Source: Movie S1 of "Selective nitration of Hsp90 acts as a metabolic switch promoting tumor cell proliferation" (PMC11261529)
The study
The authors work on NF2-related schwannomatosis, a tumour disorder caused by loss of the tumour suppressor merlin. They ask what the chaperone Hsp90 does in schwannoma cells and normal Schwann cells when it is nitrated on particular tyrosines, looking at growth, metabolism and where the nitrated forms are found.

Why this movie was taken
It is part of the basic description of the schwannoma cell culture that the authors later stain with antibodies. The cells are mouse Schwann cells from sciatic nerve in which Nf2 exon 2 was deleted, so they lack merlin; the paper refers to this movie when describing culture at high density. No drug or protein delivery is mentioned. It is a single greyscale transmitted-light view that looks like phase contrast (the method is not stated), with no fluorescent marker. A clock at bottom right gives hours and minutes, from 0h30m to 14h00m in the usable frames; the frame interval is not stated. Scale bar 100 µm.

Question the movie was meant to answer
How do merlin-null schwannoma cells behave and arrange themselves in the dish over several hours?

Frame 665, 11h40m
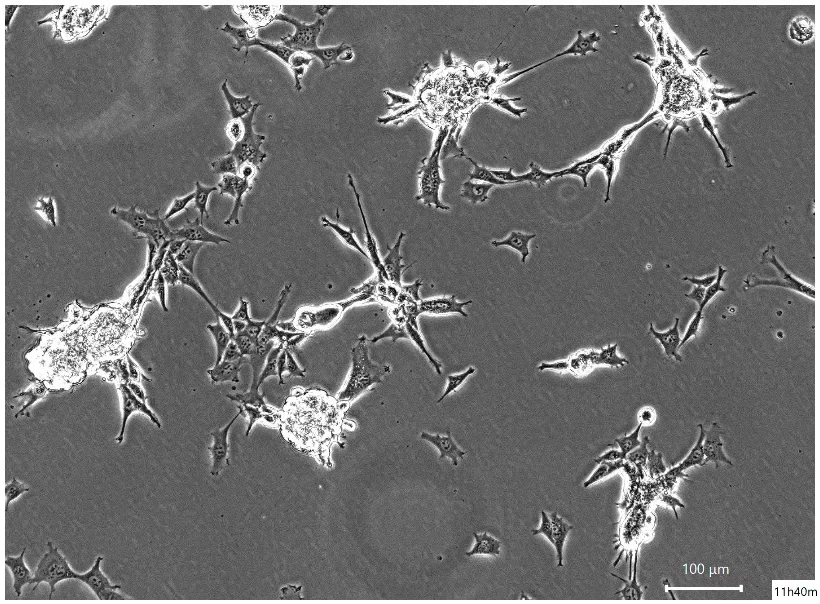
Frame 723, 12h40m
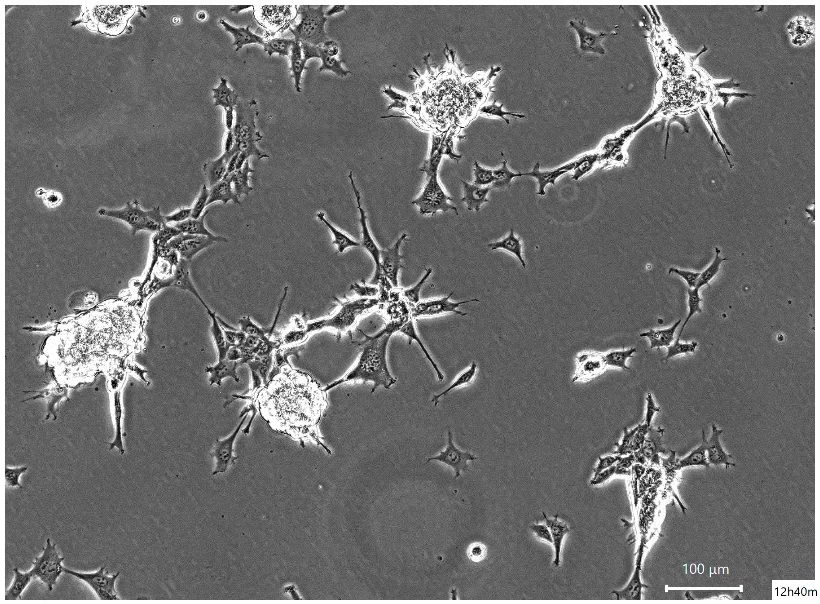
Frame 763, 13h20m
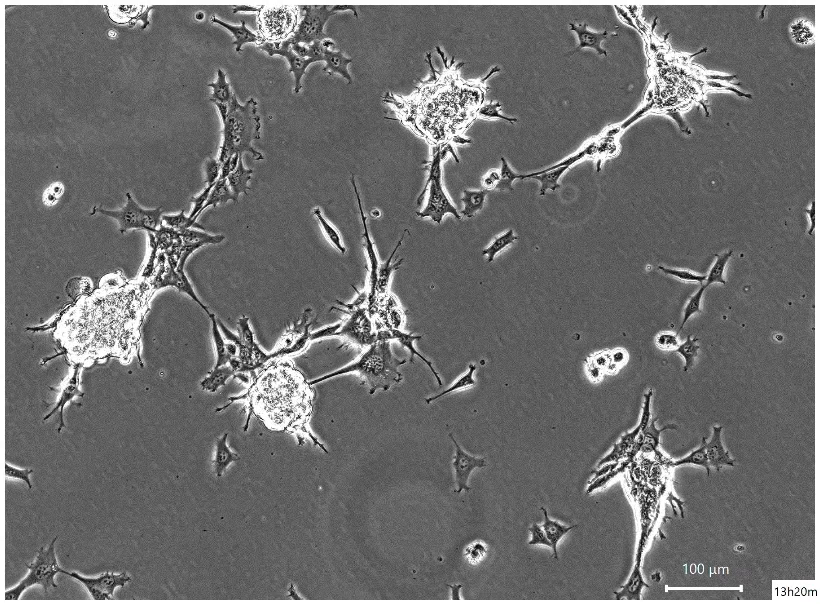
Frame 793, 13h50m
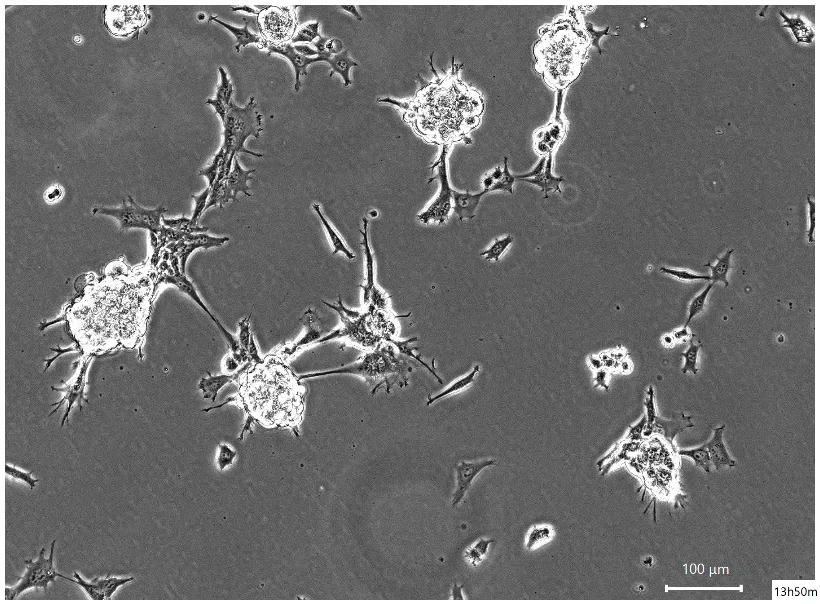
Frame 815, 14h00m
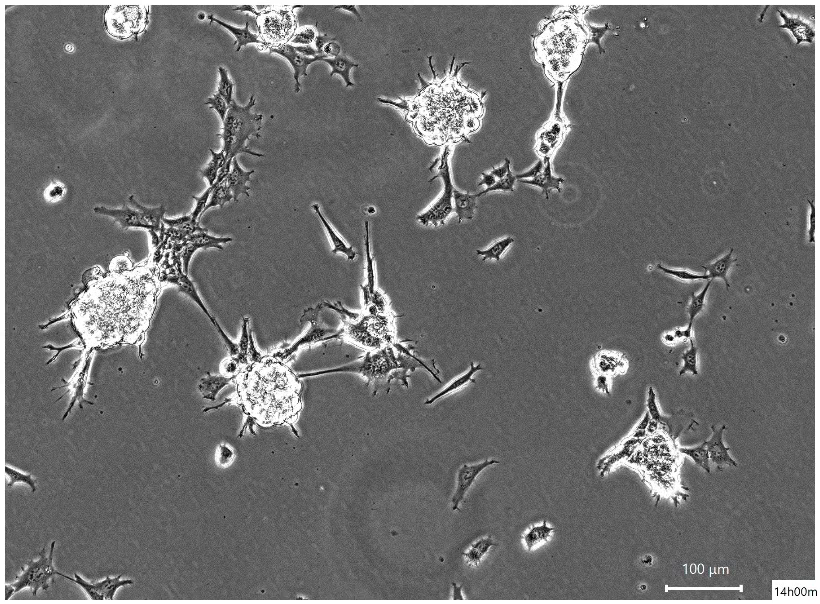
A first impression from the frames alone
Spontaneous anchor failure acts like a natural laser cut and reveals the mound's force balance. Seen: between 13h20m and 13h40m the mound loses its splayed free-side spikes, moves 100 µm or more toward the left upper mound, and rounds; its cable shortens to roughly half and swings upright but holds. The mound moves sideways rather than straight along the cable. Inference: at least two other pulls, the cable and an arm toward the top edge, were balanced by the lost anchors, and cell-cell links were stronger than substrate anchors. Whether the arm truly pulled is unproven.

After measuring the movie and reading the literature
Cell mound snaps sideways when its footholds fail
One clump of cultured nerve-sheath tumour cells lost its last footholds on one side and within ten minutes jumped about 0.14 mm sideways, ending close to the line between its two remaining attachments, as expected if both had been pulling on it.

First the limits. This is one large event in one movie, at ten-minute sampling, without force measurement, cutting, inhibitor or merlin-positive control. Tension is therefore inferred.

Merlin-null schwannoma cells here gather into mounds joined by strands of cells. The upper-right mound sat nearly still for almost three hours between an arm running up out of the frame, a cable curving down-left, and spikes gripping the dish on its free right side. Between 13h30 and 13h40 it jumped 141-149 µm leftwards, after at most 6 µm per step before. The spikes vanished from the vacated area, the mound rounded, and the cable shortened by one-third, swung nearly upright and held. Dust and debris stayed put and no other tracked mound jumped.

The geometry supports a recoil. Arm and cable met at about 96°; the mound moved at 168°, between arm (122°) and cable (218°), and ended with the three points near a line (166±9°). A cable alone should have pulled it down-left, so the arm probably pulled too. The direction test is weak, because any ratio of two pulls fits within that wedge, and the arm's far end is unseen.

In 4 of 4 attachment losses that I picked by eye, the core moved away from the lost side, but only this one moved far; the others moved 22, 14 and 8 µm.

Several results narrow the original claim. Free-side structure fell 40% over 50 minutes before the jump, and earlier spike losses produced steps of only 1-6 µm, so this was no clean cut. Cell-cell links are not generally stronger than substrate anchors: a bridge at upper left parted between 4h50 and 5h00, and this same arc lost its left link around 10h40-10h50, each with only 1-4 µm of core movement. What remains is that the cable outlasted the footholds in this event. Rupture, active withdrawal and a growing off-frame pull cannot be told apart.

The paper uses the movie to show cluster formation; its text passages, Figs 6, S1 and S3 that I viewed contain no such measurement. The principle is known: clustered neurons are modelled as moving along the net strand force once it exceeds adhesion, and axon branch points shift fast when balance breaks. This is a measured single new case of a known behaviour. The next test is imaging every few seconds with traction measurement in Nf2-null and normal Schwann cells.

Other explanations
1. Recoil triggered by extra off-frame pull (about 35% as trigger, overlapping): the arm's crossing of the top edge moved left and the mound crept about 14 µm left between 12h50 and 13h30. Against: spikes were already thinning, though that may also be a response to load.
2. Active spike withdrawal as mounds compact (about 50% as trigger, overlapping): free-side structure fell 40% over 50 min, and the left upper mound also loses spikes late. Rupture and withdrawal cannot be separated at 10 min.
3. Crawling by leading protrusions (<3%): the jump was at least 14 µm/min with none seen ahead.
4. Stage jump, splice, or flow moving a loose mound (about 5%): dust, debris, clock and other mounds argue against; local flow on an already loose mound is hard to exclude wholly.
5. Rounding from cell death or phototoxicity (about 10% contributor): no viability marker; could explain release, not direction.

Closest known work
Nearest: PMC3904852 (opened), clustered locust neuron cultures. Its Fig. 6B force diagram (read as caption) has a cluster pulled by several strands moving in the net-force direction when the vector sum exceeds substrate adhesion, to a new equilibrium. Differs: neurites, days, a model. Left as new: one measured jump with before/after angles in a schwannoma cell mound.
PMC5478281 (opened), axon networks: breaking the tension balance at a branch point gives a fast shift and angle change; single axons.
PMC10881163 (opened): abrupt, apparently passive tail retraction on adhesion release in single mesenchymal cells.
PMC12934997 (opened): N-cadherin supports schwannoma cell adhesion and aggregation; no release event in the passages read.
PMC8470239 (opened): ROCK-dependent condensation and partial detachment of stromal cell sheets.
PMC10905550, PMC8517024, PMC6663865 (opened): Schwann spheroids, stem-cell colony mechanics, and the cell model; no snap in the passages read.

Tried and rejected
Rejected: stage shift, repeated frames or splice; halving of the whole cable; equal tensions; a general rule that links outlast anchors. Failed measurements replaced: segmentation including the frame border, tracker locking on to the cable bead, reach saturating at the window edge; replaced in checks. Template matching on the nearby cell and debris was unusable where the mound overlapped (correlation 0.17-0.42). Positive control: the leg measure detects the visible upper-left leg loss. Ten searches found no such snap in Schwann or schwannoma clusters, but reach only titles and abstracts of open papers.

